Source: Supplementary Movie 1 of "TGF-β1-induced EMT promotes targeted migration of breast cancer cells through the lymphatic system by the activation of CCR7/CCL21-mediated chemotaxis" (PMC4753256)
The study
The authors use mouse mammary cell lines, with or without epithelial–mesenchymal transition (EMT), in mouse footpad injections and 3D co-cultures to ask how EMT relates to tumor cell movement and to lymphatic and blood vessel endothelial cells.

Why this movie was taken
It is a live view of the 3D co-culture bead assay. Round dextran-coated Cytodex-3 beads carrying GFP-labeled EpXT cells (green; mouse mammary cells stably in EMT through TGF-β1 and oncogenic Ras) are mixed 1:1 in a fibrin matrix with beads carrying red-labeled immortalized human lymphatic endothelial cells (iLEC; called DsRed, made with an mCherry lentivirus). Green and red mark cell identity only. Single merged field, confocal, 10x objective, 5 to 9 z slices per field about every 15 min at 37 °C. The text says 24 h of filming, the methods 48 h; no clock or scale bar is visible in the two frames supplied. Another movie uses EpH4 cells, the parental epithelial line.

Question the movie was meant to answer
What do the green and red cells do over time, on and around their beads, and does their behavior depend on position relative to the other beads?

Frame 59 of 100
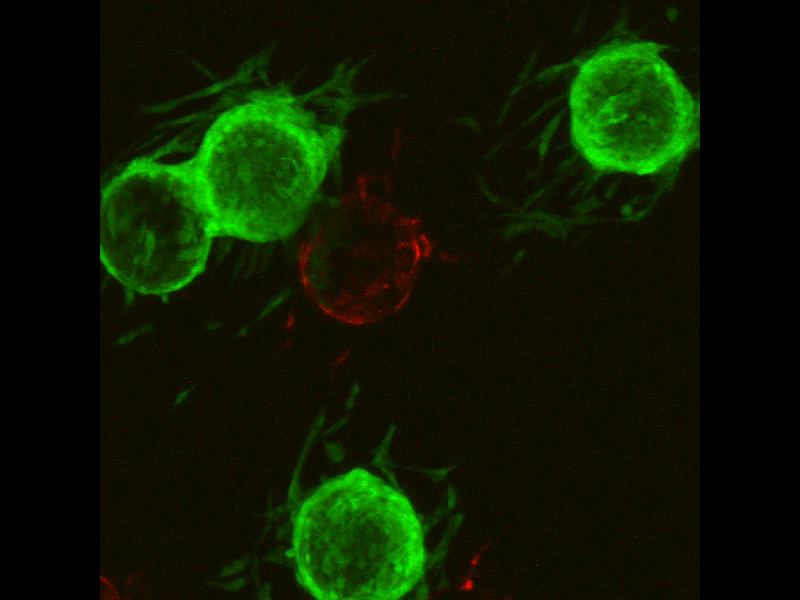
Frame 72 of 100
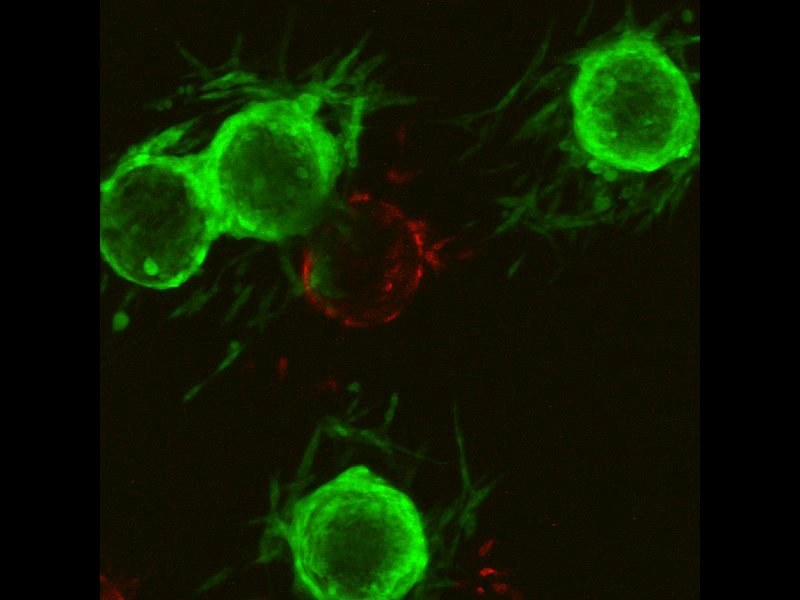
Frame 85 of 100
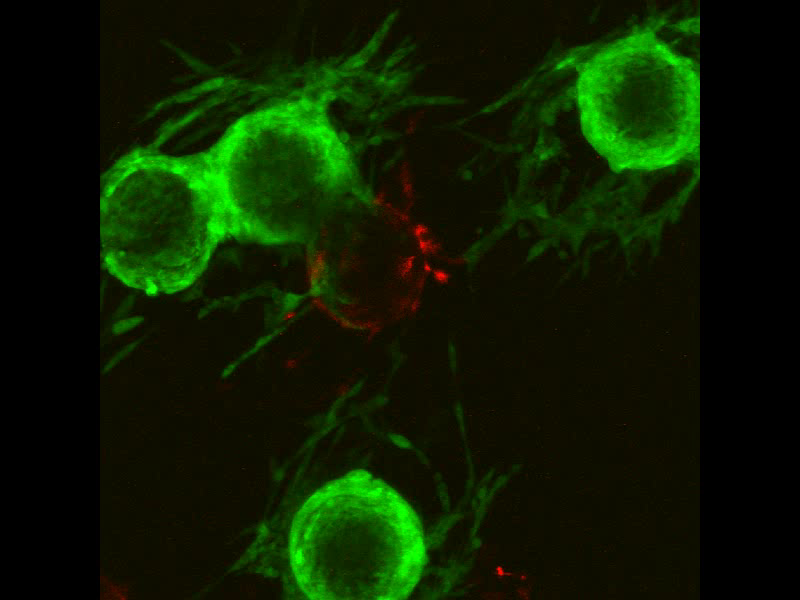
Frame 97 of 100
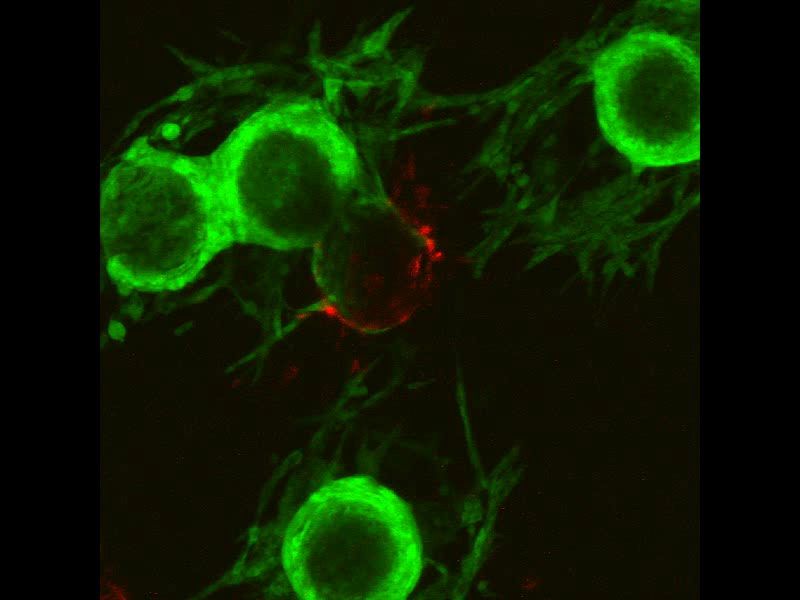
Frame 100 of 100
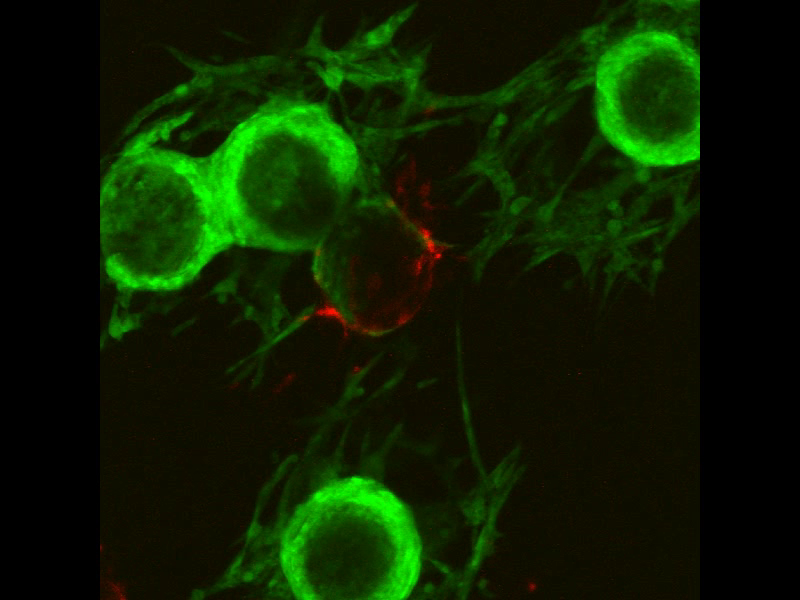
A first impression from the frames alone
Homotypic contact builds a thick cell bridge, while the heterotypic bead contact becomes a dark gap in both labels. Seen: the junction between the paired EpXT beads thickens into a bright bridge. Where the same upper bead meets the iLEC bead, its GFP rim fades and breaks open, and little mCherry remains. GFP accumulates instead at the margins of the contact, as a strand at the top and cells at the base. Inference: cells may leave or be squeezed from the heterotypic contact, or the EpXT coat may open and supply the cells that spread over the iLEC bead. Known: ephrin/Eph repulsion and differential cadherin adhesion can make homotypic and heterotypic contacts differ. Main alternative: one bead lies under the other and shades it, or the overlap leaves the sampled z range. This contrast lies within a single bead and the notes do not address it.

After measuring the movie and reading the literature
Tumor-cell coat thins where it meets lymphatic bead
In the one contact filmed, a bead's tumor-cell coat dims where it closes on a lymphatic-cell bead while tumor cells appear on that bead and its own label fades there, but the tumor-tumor contact used for comparison was being pulled apart, so the movie cannot show that cell type causes the difference.

Three tests that would settle the claim cannot be run on this material: single z slices at the contact, bead pairs of each kind at equal spacing, and tracking of individual cells. Everything below rests on one EpXT-iLEC contact and one EpXT-EpXT contact.

The contrast the first reader saw is in the pixels. The upper EpXT bead touches another EpXT bead on its left and nears an iLEC bead on its lower right. Its GFP rim toward the EpXT partner climbs from 93 to 231. Toward the iLEC bead it rises to 87 at frame 40 and falls to 40. On the three other EpXT beads, 15 of 15 measurable rim sectors brightened over those last 60 frames, so bleaching or general focus change is not the reason. mCherry at the contact nearly vanishes between frames 45 and 60 while the rest of the iLEC rim holds.

Several measurements go against the description. The sector was already dimmest at frame 1. The contact is not empty: GFP on the facing rim of the iLEC bead rises from frame 30 onward (images). And the two junctions have opposite geometry. The EpXT beads move apart, 109 to 151 px between centers, and cells fill the space; the EpXT and iLEC beads come together, 150 to 126 px. Thus a thick bridge has room in one place and little in the other.

I think tumor cells cross at the contact and settle on the iLEC bead, whose label is lost there, thinning the coat they came from. Summed GFP falls on one bead and rises on the other by similar amounts, but the approaching beads shift pixels between masks, so this is weak support. Total red on the iLEC bead falls only about 10%, which suggests iLECs are moved more than lost. An uneven starting coat alone does not explain it, because a dimmer sector on the left bead filled in. Optical loss may contribute. Repulsion fits poorly, since EpXT cells occupy the other bead. No mechanism was tested.

Movie 2 has no matching contact, and its iLEC-iLEC junction also darkens. 

The paper reports migration to and coverage of iLEC beads, not the contact zone. Fig. 2f shows green replacing red on one iLEC bead, but not clearly on another, and bright EpXT bridges to iLEC beads, against a general dark gap. Local clearing of lymphatic endothelium under breast tumor spheroids is known, as is mesothelial clearance. What remains new is a single instance of the tumor coat thinning on the contact side.

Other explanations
1. Optical or z-sampling loss (about 25% as main cause; may contribute). For: 10x, 5-9 slices, merged projection, bead depths unknown; interior dims too. A control-bead off-center sector reads 40 without contact (lower bead), although that tracker was pulled by the frame edge. Against: fitted outlines do not overlap at frame 100 (about 10 px gap); loss is confined to one side; fine GFP structures remain visible and new GFP appears in the zone.
2. Heterotypic repulsion by Eph/ephrin or cadherin mismatch (about 10%). For: one-sided recession after approach. Against: EpXT cells occupy the iLEC bead, unlike a segregating border; nothing was manipulated. iLEC retraction, pushing and death are not distinguished.
3. Uneven starting coat alone (about 5%). For: dimmest sector at frame 1. Against: it brightened to frame 40 and then fell; an equally dim sector on the left bead filled to 210.
4. Mechanical squeezing in the closing slot: not separable from the best account.
5. Bleaching, global focus drift, saturation: rejected as sole cause, because 15 of 15 control sectors brightened.

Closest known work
Nearest, opened in passages: PMC3142797, MCF-7 spheroids open gaps in a lymphatic endothelial monolayer by 12(S)-HETE-driven LEC retraction. Same: breast tumor cells and local LEC loss at contact. Differs: flat monolayer, hours, mechanism tested. What is left as new: the bead geometry, and thinning of the tumor coat on the contact side, seen once.
PMC12110144 (opened in passages): spheroids push mesothelium aside and disperse into the gap; other cell types.
PMC5550979 (opened in passages): Eph/ephrin heterotypic repulsion sharpens borders in HEK293 cells; there cells segregate, here they cross.
Not opened, abstracts only: PMC4058079, PMC6589087, PMC7463713; PMC4770771, PMC7248751; PMC5929907 and PMC8656640. Microcarrier searches gave no matching result.

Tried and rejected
First circle tracker locked onto a wrong edge and was discarded; an inner-edge fit with visual check replaced it. Rejected: 'dark in both labels' (GFP above background and rising); 'the gap arises only at contact' (sector dimmest at frame 1); starting coat as sole cause (left-bead sector filled); bleaching, drift, splices and saturation. GFP mass balance between beads tried but confounded by mask geometry. Movie 2 lacks the needed contact.

